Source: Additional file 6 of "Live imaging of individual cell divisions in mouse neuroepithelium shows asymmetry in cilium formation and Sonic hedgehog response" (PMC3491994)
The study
The authors film single cell divisions in cultured slices of mouse embryo neural tube, and follow either primary cilium formation or the response to Sonic hedgehog (Shh) in the daughter cells.

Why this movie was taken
It is one of the Shh-response recordings. The slice is from an E8.5 embryo positive for both the dsRed Cre reporter and the Olig2-eGFP BAC transgene. Tamoxifen at E6.5 switched on dsRed (red) in a small subset of cells and all their progeny, so individual cells can be followed. Olig2-eGFP (green, throughout the cytosol) reports Shh response. Single panel, live confocal imaging with a 40x objective; z-stacks up to 25 µm deep (1.5 µm spacing) taken every 10 min. The printed clock runs from 0 to about 5 h 51 min; the file has many more frames than time points, so some are probably repeats or display changes. The scale bar appears to read 2 µm (hard to read). A white arrow was added by the authors.

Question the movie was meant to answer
When a dsRed-labelled neuroepithelial cell divides, whether, when and in which cells does the Olig2-eGFP signal appear?

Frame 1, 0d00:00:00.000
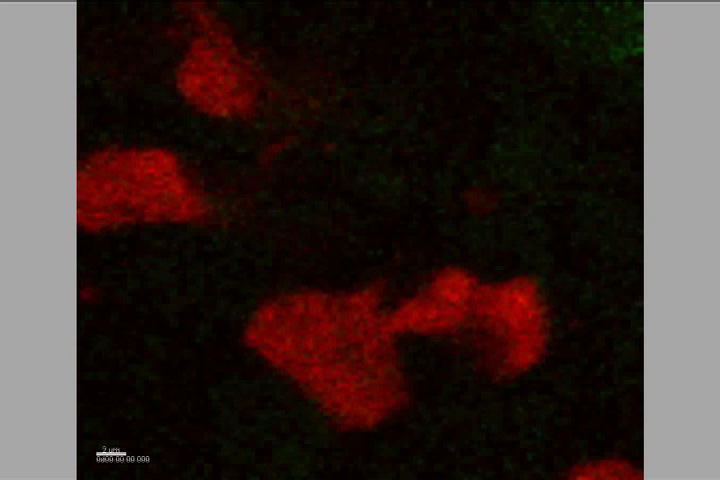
The neural tube wall is a pseudostratified epithelium: each progenitor spans it by thin processes, and its nucleus normally moves to the apical (luminal) surface to divide. Shh from the notochord and floor plate patterns these cells. In other work, Shh binding to Patched1 releases Smoothened, which acts through the primary cilium to shift Gli factors toward activation, and sufficient signalling switches on Olig2 in motor neuron progenitors. Cells generally lose the cilium around mitosis and rebuild it afterwards, so division could affect when daughters respond. Olig2-eGFP reports that response late, after transcription, translation and fluorophore maturation.

At time zero, several scattered progenitors carry dsRed, as expected from sparse recombination, and one tapers into a process typical of neuroepithelial cells. A broad dsRed-positive body abuts a narrower, curved one; they may be clonal relatives, but touching profiles alone cannot show whether they are sisters, neighbours or one irregular cell. No division is evident. The dsRed-positive cells show no Olig2-eGFP clearly above background, so they have not yet responded detectably, although signalling below the reporter's threshold remains possible. Weak eGFP in a dsRed-negative area at the field's edge suggests that some nearby tissue has already begun expressing the reporter.

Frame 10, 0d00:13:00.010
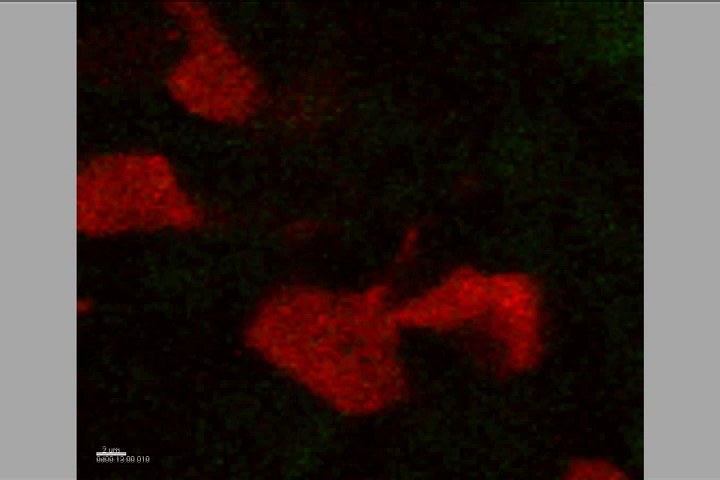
The dsRed-positive progenitors are still in place and undivided after 13 minutes, making only the small shape changes expected of cells packed in a moving epithelium. The broad cell has drawn in its far end by about a micrometre, while its curved partner has smoothed into a more continuous arch. Neither rounds up or shows a cleavage furrow, so neither looks mitotic.

A thin dsRed-positive strand now lies beyond the broad cell's small peak, nearly in line with it. It is probably part of that cell's apical or basal process, either newly extended or, more likely, brought into the imaged depth by slight movement, since faint dsRed fragments elsewhere also come and go. Nothing here marks cilia, so the strand should not be read as one.

Olig2-eGFP remains at background in the dsRed-positive cells, and the weak signal in the neighbouring tissue has not clearly strengthened. Thirteen minutes is short for a new transcriptional response to become visible as mature eGFP.

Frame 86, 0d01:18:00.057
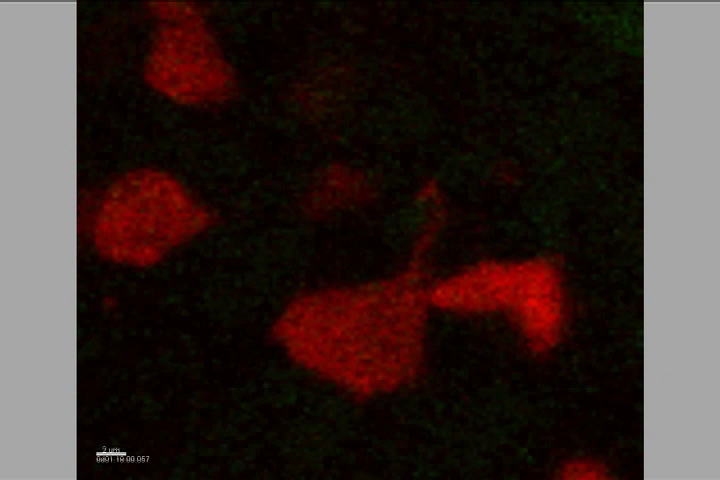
About an hour on, the dsRed-positive progenitors have changed shape and shifted relative to one another, but none has divided. The strand beyond the broad cell now joins its shoulder and reaches roughly 6 µm. This strengthens the reading that it is one of that cell's processes, although growth and movement into the imaged depth remain hard to separate. The curved partner has become more compact, meets the broad cell at a narrow tip and carries dsRed about 1.4 times as bright, which makes two separate cells more likely than one irregular cell.

Another progenitor, previously cut off by the field's edge, was nearly round by 1 h 05 min and had a tapered end again by 1 h 18 min. This could reflect nuclear movement swelling the soma or a different slice through the cell; mitotic rounding is possible but unproven.

A small Olig2-eGFP patch, about three times as bright as its surroundings, stands out from 39 min in dsRed-negative tissue just beyond the broad cell's strand, and by 1 h 18 min the strand's tip lies against it. It probably belongs to an unlabelled cell or process that has already responded to Shh. The dsRed-positive bodies stay at background, so any Shh signalling in them has yet to produce detectable reporter. The edge tissue has lost roughly 40% of its eGFP above background, so no induction is visible there either.

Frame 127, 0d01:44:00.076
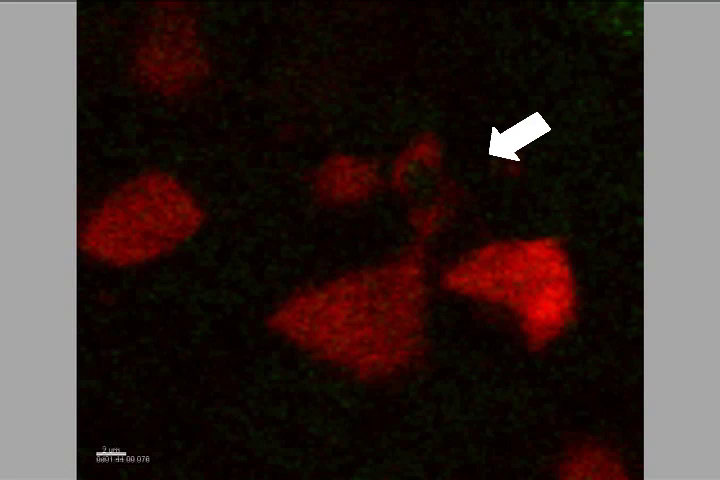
The process reaching out from the broad progenitor now ends in a more complex structure: by 1 h 44 min the strand joins a small dsRed-positive bead and, beyond it, a ring about 3 µm across. The ring is much smaller than the nearby cell bodies, so it is more likely a swollen process or endfoot, or the edge of another labelled cell, than a rounded mitotic cell. The authors' arrow now points toward it, but no furrow or paired daughters are visible. Beside it a second dsRed-positive profile has filled out to 4-5 µm, while a progenitor at the field's edge has lost about a third of its dsRed brightness. Such simultaneous gains and losses suggest that the tissue is shifting through the imaged depth.

The ring's dsRed-poor centre carries Olig2-eGFP about three times as bright as the surroundings, where the eGFP patch lay beside the strand tip at 1 h 18 min. dsRed-positive cytoplasm has therefore probably come to surround an eGFP-positive structure that was already there, or been brought into view around it. The brightest dsRed cell has no more eGFP than background, so dsRed bleed-through does not explain the signal. It does not establish a Shh response by the labelled cell, whose cytoplasm should carry the reporter.

The curved partner has widened into a wedge and a gap now separates it from the broad cell, further supporting two cells. The progenitor suspected of rounding remains a single oval, giving no support for mitosis.

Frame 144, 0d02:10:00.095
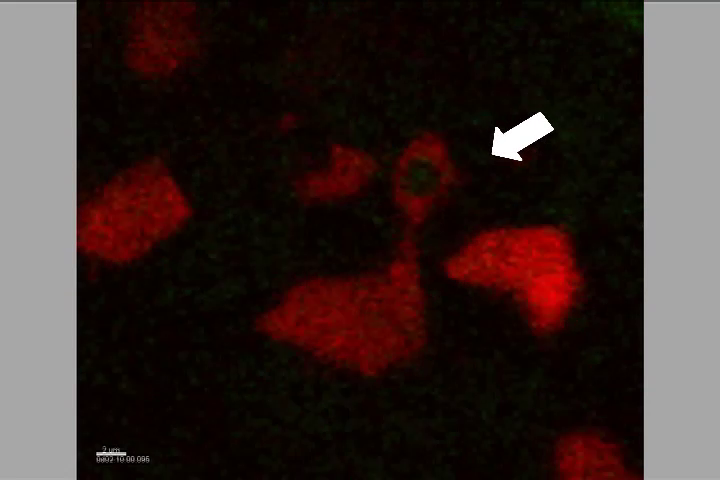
The broad progenitor and the dsRed-positive ring now look like parts of one continuous structure. By 1 h 57 min the bead had become the lower wall of the ring, so it was not a separate object. By 2 h 10 min the ring is a closed oval, roughly 4 by 6 µm, tapering into a thin neck that meets the cell's drawn-out shoulder. This favours a swelling along the cell's process, though a second labelled cell touching it remains possible. The neck could be mistaken for a cytokinetic bridge, but no rounding or furrow preceded it.

The ring's dsRed-poor core has persisted across three time points, so it is a real structure. Its Olig2-eGFP signal has risen slightly, to about four times background, but stays in the core; the surrounding dsRed-positive cytoplasm holds scarcely more eGFP than other labelled cells. An empty vacuole would not carry more reporter than the cytoplasm around it, so the process of an unlabelled, Shh-responding neighbour enclosed by labelled cytoplasm, or an engulfed eGFP-positive fragment, fits better. A responding labelled cell should fill its cytoplasm, so a Shh response in this clone remains unproven.

The curved partner briefly extended a short tail, then became blunt again, still undivided.

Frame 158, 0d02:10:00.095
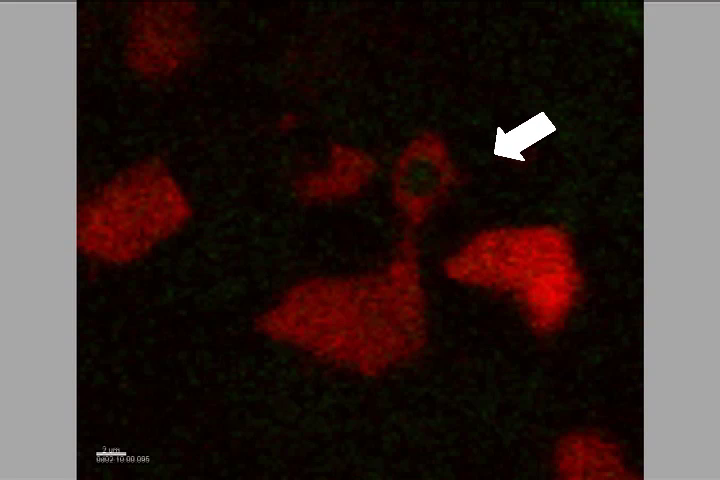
The tissue has not moved on: the clock still reads 2 h 10 min, and the dsRed-positive progenitors, the ring with its neck and the weakly Olig2-eGFP-positive neighbouring tissue are all unchanged. This is the same time point held on display, so it neither shows that the structures are stable nor independently confirms the eGFP signal in the ring's core.

The held view does allow one more reading to be weighed. The core could be a nucleus that holds eGFP but excludes dsRed. At about 2 µm across, though, it is small for one unless only its edge is in view, and the other labelled cell bodies show no comparable dsRed-poor centre. An enclosed unlabelled process or eGFP-positive fragment therefore still seems more likely. No division or cell-filling reporter signal is visible in the labelled cells, so the question of a Shh response after division remains open.

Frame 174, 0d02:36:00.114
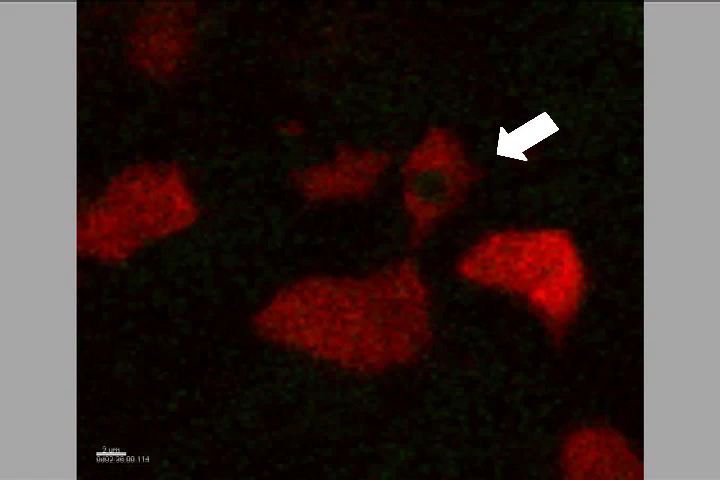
The link between the ring-bearing body and the broad progenitor is thinning but has not broken. At 2 h 23 min a broad neck still joined them; by 2 h 36 min it has narrowed to a short tail, with only a faint dsRed-positive trace reaching the progenitor's shoulder. That trace is about half as bright as the neck was, yet brighter than the empty gaps between unconnected cells. The body has meanwhile filled out with dsRed around its core, so it looks more like a small cell. This weakens my earlier preference for a swelling on a process. It could be a daughter with a thinning bridge, a separate labelled cell touching the progenitor, or a swelling whose stalk is being drawn out. The neck may also have partly left the imaged depth. With no rounding or furrow seen beforehand, division remains unproven.

The core's Olig2-eGFP was clearer at 2 h 23 min and has weakened again, though it still exceeds background about three-fold. It does not spread through the cytoplasm, so a Shh response by this cell is not yet established. The curved partner has regrown a pointed tail, undivided.

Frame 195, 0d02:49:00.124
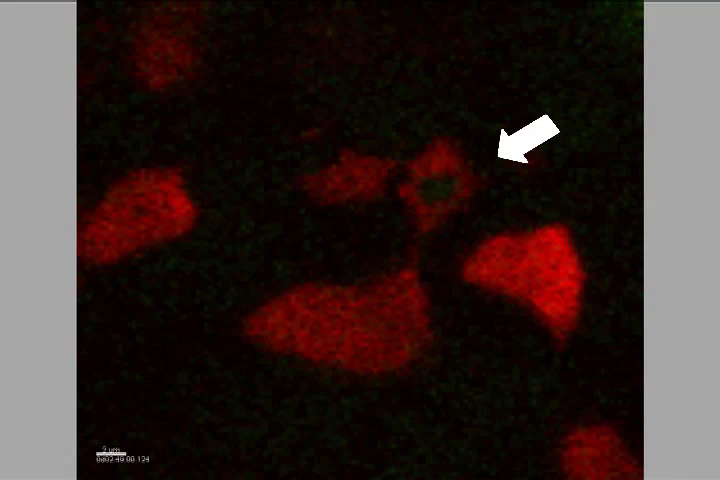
The ring-bearing body and the broad progenitor are still linked, or at least aligned, by a faint dsRed-positive thread about 2-3 µm long that reaches the progenitor's shoulder. It is about as bright as the trace at 2 h 36 min, so the thinning has paused rather than gone on to a break. A fine tether suits a stretched epithelial process or a late intercellular bridge, but without a preceding furrow it cannot identify sisters.

The body has shortened and become angular, while its dsRed-poor core has become wider than it is tall, roughly 2.5 µm across. That change in shape suggests a deformable compartment or an enclosed neighbour's process rather than a rigid fragment. The core's Olig2-eGFP is easier to see again, but the surrounding cytoplasm still lacks it, so this is not a clear Shh response by the labelled cell.

The curved partner has broadened into a triangle, undivided and without detectable reporter.

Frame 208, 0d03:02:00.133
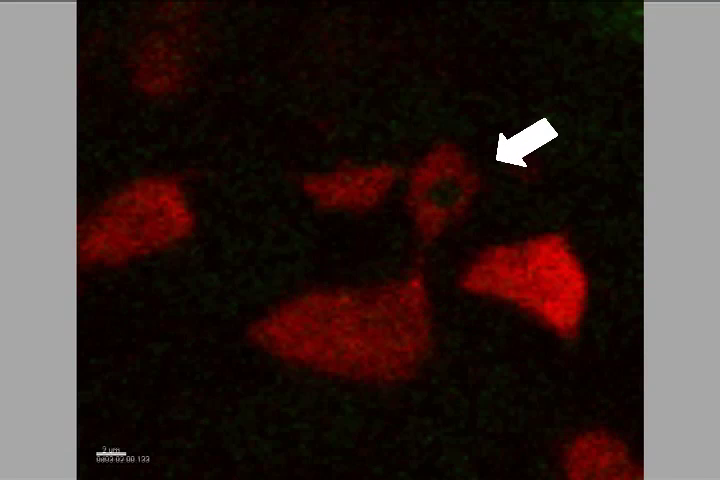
The small ring-bearing body is relaxing into a smooth, teardrop-shaped cell or swelling. Its corners have rounded off and its dsRed-poor core has shrunk from about 2.5 to 2 µm. Its tail points at the broad progenitor's shoulder, where a dsRed-rich dot now caps the tip and a thin thread spans the gap, as bright as before. That persistent alignment favours a real process or bridge over chance contact, but still cannot show that the two are sisters.

Another dsRed-positive profile beside the body has flattened but remains separated from it by a narrow gap, so it is also a possible relative or simply a neighbour. The curved partner has retracted its pointed tail. No cell shows a furrow.

The core's Olig2-eGFP has dropped to about half its previous level above background, its weakest since the ring appeared, and the surrounding labelled cytoplasm has not gained any. A drop this fast more probably reflects a depth shift, or noise in a dim signal, than loss of stable eGFP. The eGFP-positive tissue at the field's edge is about as bright as at 2 h 49 min, so no new induction is visible there.

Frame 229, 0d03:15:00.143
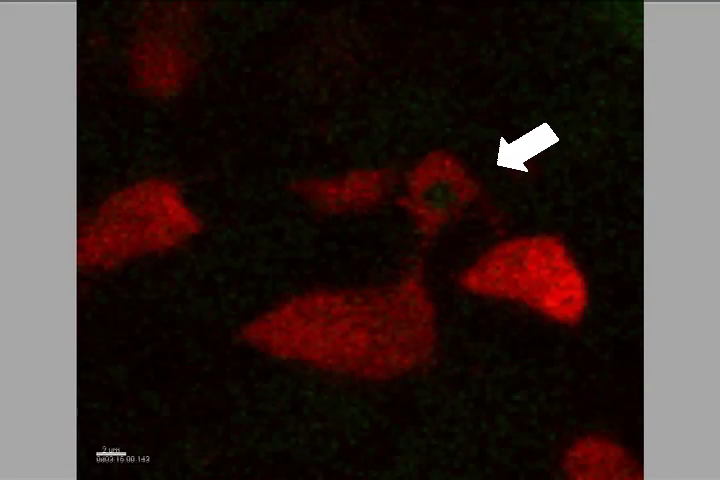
The small ring-bearing body has become shorter and more irregular, with ragged points facing the flattened dsRed-positive neighbour and a faint, beaded dsRed strand running from its other flank toward the curved partner. The thread toward the broad progenitor persists, but the dsRed-rich dot that capped its shoulder has gone. Fine extensions in several directions suit a small cell or swelling with several thin processes better than a daughter held by a single cytokinetic bridge, although a fragmenting body is also possible. All of this appears at one new time point, so a slightly different depth could contribute.

The core's Olig2-eGFP has recovered to its earlier level, so the dip at 3 h 02 min was not a loss of the structure, but it still has not spread into the surrounding dsRed-positive cytoplasm. The eGFP-positive tissue at the field's edge is unchanged, with no sign of new induction. The curved partner has rounded into a smooth dome without a furrow, which is reshaping and not evidence of mitosis.

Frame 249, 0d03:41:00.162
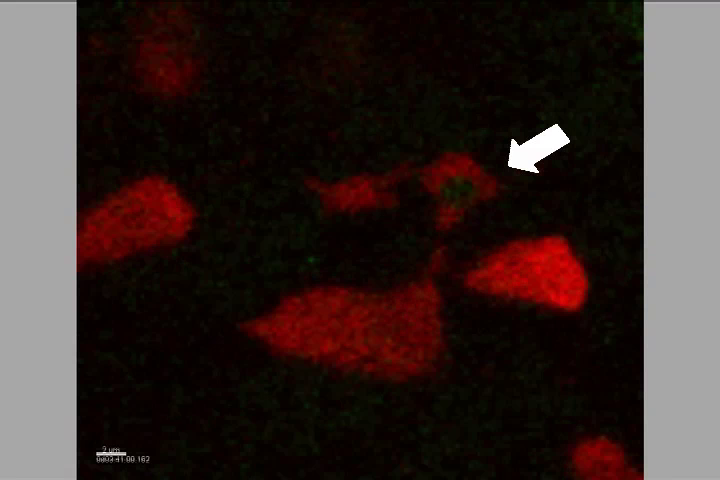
The small ring-bearing body keeps remodelling its outline and contacts, as a living, deformable cell or process might. By 3 h 28 min its ragged points had smoothed into a dome, arguing against steady fragmentation. By 3 h 41 min it is angular again, and a thin dsRed-positive strand reaches it from the flattened neighbour. The beaded strand toward the curved partner was already gone at 3 h 28 min, so my earlier case for several lasting processes was too strong. The new strand could likewise be a brief contact or a slight change in imaged depth.

The thread toward the broad progenitor has thinned to its faintest so far, with a short tail facing a stub on that cell's shoulder. A trace of dsRed still bridges them, a little brighter than in empty gaps between unconnected cells, so this is not evidence of abscission.

The Olig2-eGFP signal still occupies a core of about 2-2.5 µm, is no clearly brighter and does not fill the dsRed-positive cytoplasm. The curved partner has narrowed into a wedge. No division or definite Shh response by a labelled cell is visible.

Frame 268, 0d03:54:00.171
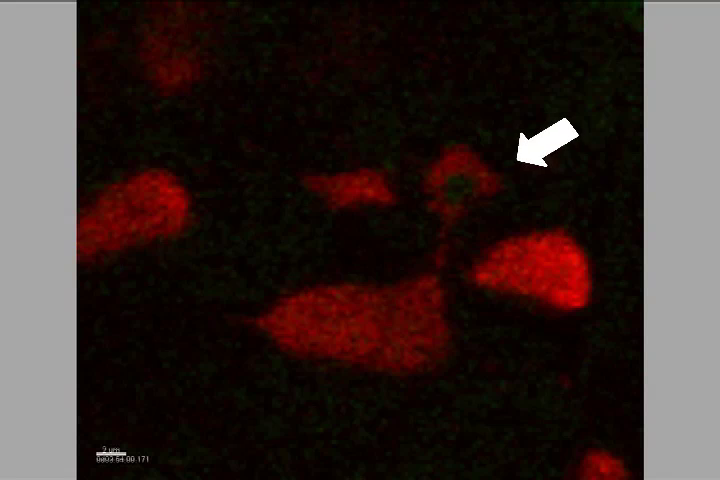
The small ring-bearing body has kept its link to the broad progenitor but lost the one to its flattened neighbour. The faint dsRed-positive thread to the progenitor is brighter again, and that cell's shoulder stub has flattened. This recovery favours a lasting thin process or bridge that varies in thickness or depth over progressive abscission, though it still cannot establish sisterhood. The strand from the flattened neighbour has vanished, so it was probably a brief contact or a slight change in imaged depth. That neighbour is now more compact and brighter in dsRed, which could also reflect depth.

The broad progenitor tapers into a fine process at its far end, as an elongated neuroepithelial cell would, and the curved partner has become plumper without a furrow.

The body's dsRed-poor core is slightly smaller, and its Olig2-eGFP is no stronger. The few eGFP-like flecks over the dsRed-positive cells average no more than the tissue background, so they are most likely noise, and neither division nor a Shh response in the labelled cells is established.

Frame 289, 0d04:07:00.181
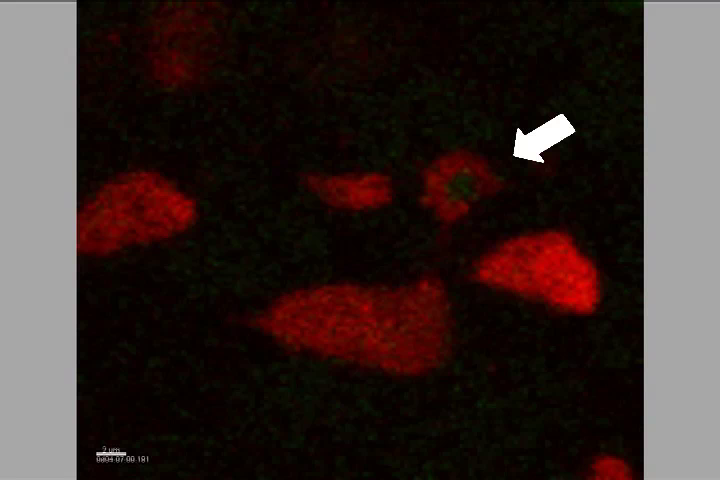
The small ring-bearing body has rounded up slightly and drawn its lower end into a blunt stub, while its link to the broad progenitor has faded almost to the level of an empty gap. The thread was plain at 3 h 54 min, and now only a trace remains below the stub, opposite a low bump on the progenitor's shoulder. Because this thread has weakened and recovered before, thinning or a slight shift in depth is more likely than abscission.

The body's dsRed-poor core has stayed enclosed while the cytoplasm around it remodelled, and its Olig2-eGFP is somewhat easier to see, about five times background. A few flecks overlap the ring's inner edge. They could be early reporter in the labelled cytoplasm, but similar flecks speckle the broad progenitor, and the ring as a whole holds no more eGFP than other labelled cells, so noise or blur from the core is the simpler reading. Signal filling the whole ring would be more convincing evidence of a Shh response.

The curved partner has stretched into a more slanted wedge, still without a furrow or detectable reporter.

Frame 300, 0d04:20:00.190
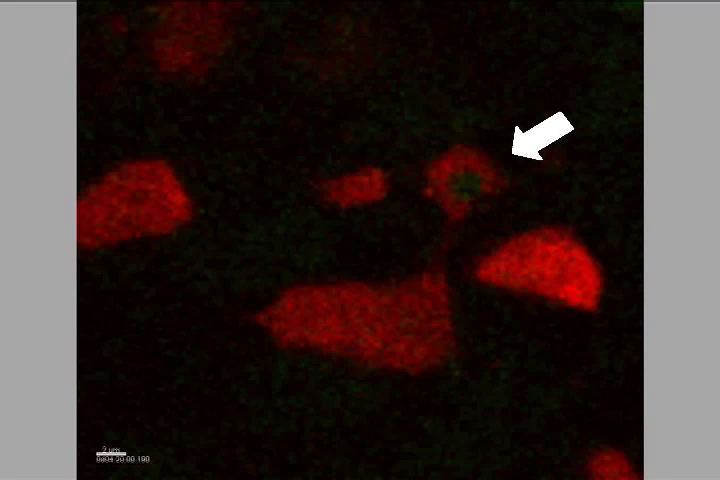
The small ring-bearing body is still physically joined to the broad progenitor, or closely apposed to it. The dsRed-positive thread that had nearly faded at 4 h 07 min is now traceable along its whole length of about 3 µm, from the body's tapered stub to the progenitor's shoulder, which has drawn into a low peak toward it. It is again as bright as at 3 h 54 min. Such recovery makes abscission at 4 h 07 min very unlikely and favours a lasting thin process, although a persistent intercellular bridge would look similar.

The body has smoothed into a dome. Its dsRed-poor core is now better defined, and the Olig2-eGFP fills it more evenly. The flecks that overlapped the ring's inner edge have not become a cytoplasmic signal, weakening the idea that they were early reporter. A distinct compartment or an enclosed unlabelled process still fits better than a Shh response by the labelled cell.

The curved partner has broadened into a smooth half-dome, and the flattened neighbour has pulled in its tapered end. Neither shows a furrow or clear reporter.

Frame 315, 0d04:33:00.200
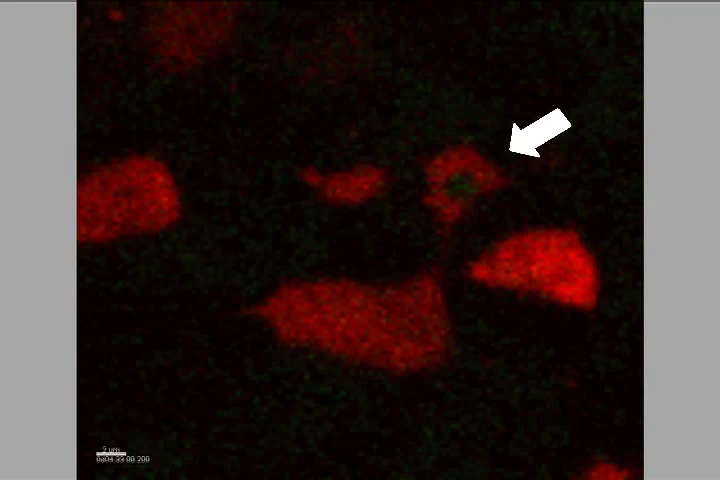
The small ring-bearing body keeps its link to the broad progenitor while its outline remodels. The dsRed-positive thread still spans the gap, though fainter than at 4 h 20 min, so a lasting thin process or bridge remains the better reading. The dome has become angular, with a point on the flank facing away from its flattened neighbour. That neighbour now sends a knobbed tail about 1-1.5 µm long away from the body. Its tapered end was pulled in only one time point ago, so the end is probably extending and retracting or moving through the imaged depth.

The core's Olig2-eGFP is no stronger than at 4 h 20 min. Since 3 h 15 min, however, it has averaged about a quarter more above background than in the first 80 minutes after the ring appeared. This modest gain could be reporter building up in the core or a shift in depth. The labelled cytoplasm still shows no clear Shh response.

The progenitor at the field's edge has rounded its exposed end, but it is partly cut off and shows no furrow, so mitosis cannot be inferred. The curved partner has become more wedge-shaped, still undivided.

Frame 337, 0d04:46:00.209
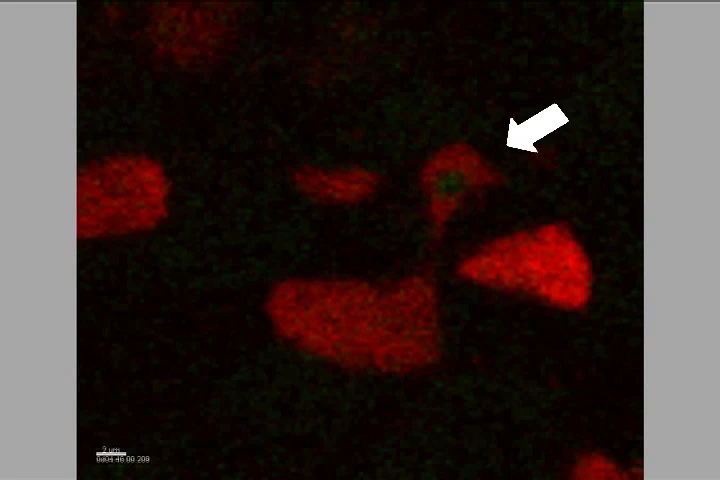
The small ring-bearing body is drawing itself out toward the broad progenitor, so whatever joins them may still do so. By 4 h 46 min its lower end has become a smooth, tapered tail, and a very faint dsRed-positive thread, near the limit of detection, continues to the progenitor's shoulder. The point on its opposite flank has also persisted, which suits a cell or swelling with more than one process.

The broad progenitor's far end is now blunt, having lost roughly 2 µm of fine tip, and the flattened neighbour has lost its knobbed tail. Retraction is possible, but several thin ends changing together could equally mean a slight shift in depth. The curved partner is a sharper wedge, with no furrow.

The body's core is rounder and more compact, and its Olig2-eGFP is the brightest so far, about six times background and strongest at its centre. Other dsRed-positive cells stay at background, so this is a real local source and not noise. It still does not fill the labelled cytoplasm, so the rise could mean more reporter in an enclosed eGFP-positive structure, or a better view of it, and a Shh response by the labelled cell remains unproven.

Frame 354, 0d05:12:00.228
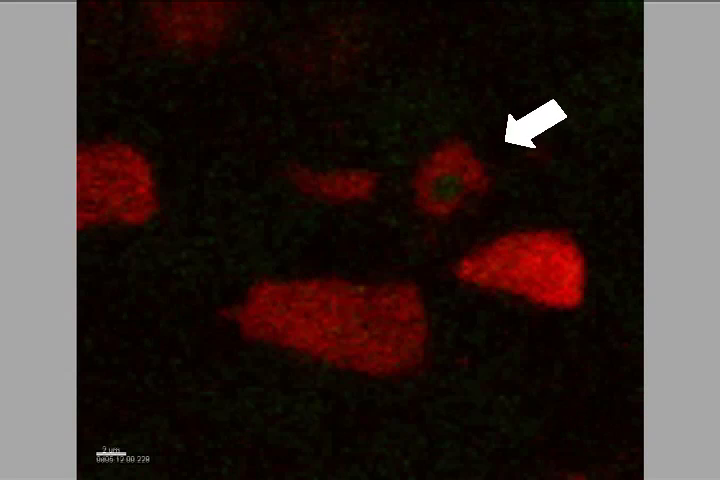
The small ring-bearing body is pulling in its processes, or they are leaving the imaged depth. Its tail toward the broad progenitor was shorter by 4 h 59 min and gone by 5 h 12 min, when the point on its opposite flank had also blunted, leaving a compact oval about 5 µm across. Only a dsRed-positive trace remains below it, facing a now smooth progenitor shoulder, and the rest of the gap holds no more dsRed than gaps between unconnected cells. The link has weakened and recovered before, so this is not yet evidence of abscission.

The broad progenitor regained a fine tip at its far end by 4 h 59 min, and its cytoplasm has since filled out toward that tip, so the blunt end I noted at 4 h 46 min was not lasting retraction. The curved partner has rounded into a teardrop without a furrow.

The core's Olig2-eGFP filled it fairly evenly at 4 h 59 min and at both time points stays close to its 4 h 46 min level, about five times background. It neither climbs further nor spreads through the dsRed-positive cytoplasm, leaving a Shh response by the labelled cell unproven.

